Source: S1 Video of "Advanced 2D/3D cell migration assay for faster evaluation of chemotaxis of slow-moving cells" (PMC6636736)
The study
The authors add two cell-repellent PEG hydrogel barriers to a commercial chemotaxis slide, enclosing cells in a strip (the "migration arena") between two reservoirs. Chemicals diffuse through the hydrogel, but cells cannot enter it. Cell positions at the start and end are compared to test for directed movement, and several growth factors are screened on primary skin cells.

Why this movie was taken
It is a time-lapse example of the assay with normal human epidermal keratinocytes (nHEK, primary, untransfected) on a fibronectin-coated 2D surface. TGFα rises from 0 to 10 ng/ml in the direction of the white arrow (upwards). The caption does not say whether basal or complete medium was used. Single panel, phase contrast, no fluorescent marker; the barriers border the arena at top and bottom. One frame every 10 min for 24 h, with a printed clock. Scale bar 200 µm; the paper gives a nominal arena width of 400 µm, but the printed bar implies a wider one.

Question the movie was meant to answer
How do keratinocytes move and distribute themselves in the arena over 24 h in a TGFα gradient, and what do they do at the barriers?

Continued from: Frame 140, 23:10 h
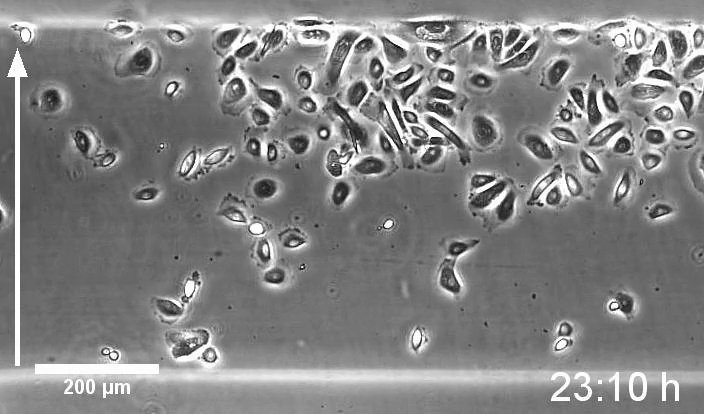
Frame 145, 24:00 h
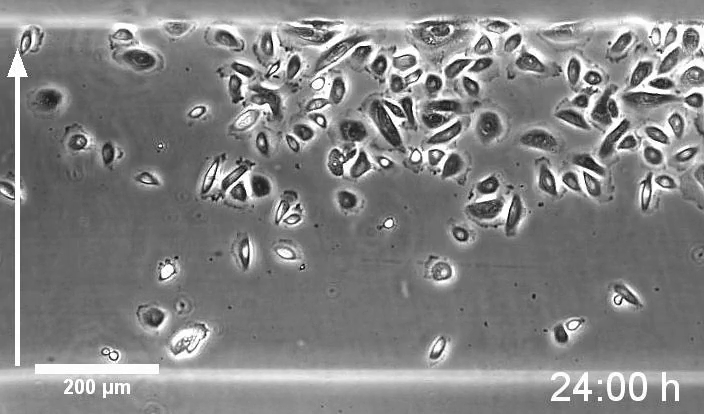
By 24 h the keratinocyte population has shifted strongly toward high TGFα. Most cells now lie in that half and under twenty remain in the low half, which was the denser one at the start. The few divisions seen and the lack of trapping at the low gel make chemotaxis the best explanation, though only a no-gradient control could exclude other causes. No cell visibly enters either gel.

The final steps are still local and noisy. Left of mid-arena, a pair drifts about 40 µm down-gradient while another cell climbs about 35 µm, and all meet beside a nearly stationary dark cell, so contacts still compete with the cue. Just below, several stragglers climb about 20-45 µm.

In the central crowd, a long dark spindle shortens by 23:30 and re-spreads as a broad oval, so the parallel alignment is again temporary. A broad cell in the left crowd contracts into a bright oval by 24:00. The granular low-side cell also compacts after a small neighbour presses against it; that neighbour's fate is unclear.

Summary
Keratinocytes crawl by pushing out lamellipodia, gripping fibronectin through integrins and pulling in the rear with myosin. TGFα activates the EGF receptor, and unequal activation across a cell can probably bias where the front forms. At 00:00 the cells were modestly spread and denser in the low-TGFα half. To 03:00 they crawled vigorously without net drift. The average then turned up-gradient, about 5 µm/h to 06:00 and 14 µm/h to 09:00, and persistent runs appeared. At the high-TGFα gel, cells stopped, aligned, slid sideways and filled gaps, forming a nearly continuous belt by 15:30. Progress was a biased wander: cells reversed, re-polarised and gathered with neighbours. The share of cell-covered area in the high half rose from about 41% to 80% by 13:00, then levelled off. From 16:40 to 18:10 the cells behind the belt showed no common climb, but low-half cells resumed climbing by 20:30. By 24:00 the crowd had broadened down-gradient and the low half was sparse. Divisions at about 04:10, 05:00, 07:10, 13:40 and 18:40 added cells; one near 09:00 left two bodies that never re-spread.

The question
The movie answers the descriptive question clearly and the causal one partly. Keratinocytes move as noisy individuals, yet the population redistributes strongly toward high TGFα, mostly between 03:00 and 13:00. At the gels they stop, flatten, align and slide, and none visibly enters. They accumulate only at the high-TGFα side; cells reaching the low edge often peel off and climb again (14:10, 18:10, 21:30), which argues against simple trapping. Chemotaxis is the best explanation. However, there is no uniform-TGFα or reversed-gradient control, the gradient is unseen, and sideways entry into the field or an unequal gel edge could contribute.

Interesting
1. Cells often round up and re-spread without dividing, sometimes on a new course (the left crawler at 11:00; the sphere of 22:10, a spindle by 23:10). Contraction may reset polarity. The rounding is certain, its role speculative. Test: image actin and myosin, with mild myosin inhibition.

2. The crowd never becomes a cohesive sheet. Parallel stacks form and dissolve (21:30-22:20), and neighbours swap until 24:00. Junctions may be weak, perhaps because of low calcium, or TGFα may keep cells motile. I am confident of the looseness, not the cause. Test: vary calcium and TGFα while imaging E-cadherin.

3. Net climb stops after about 15:00 although many cells still move. Cells behind the belt drift down, while some farther away climb again by 20:30-21:30. Crowding and a full gel edge may suffice, or the belt may take up TGFα, or contact and self-made ligands may override the cue. Confidence is low. Test: measure labelled TGFα and an ERK reporter at different cell densities, with and without blocking ligand shedding.

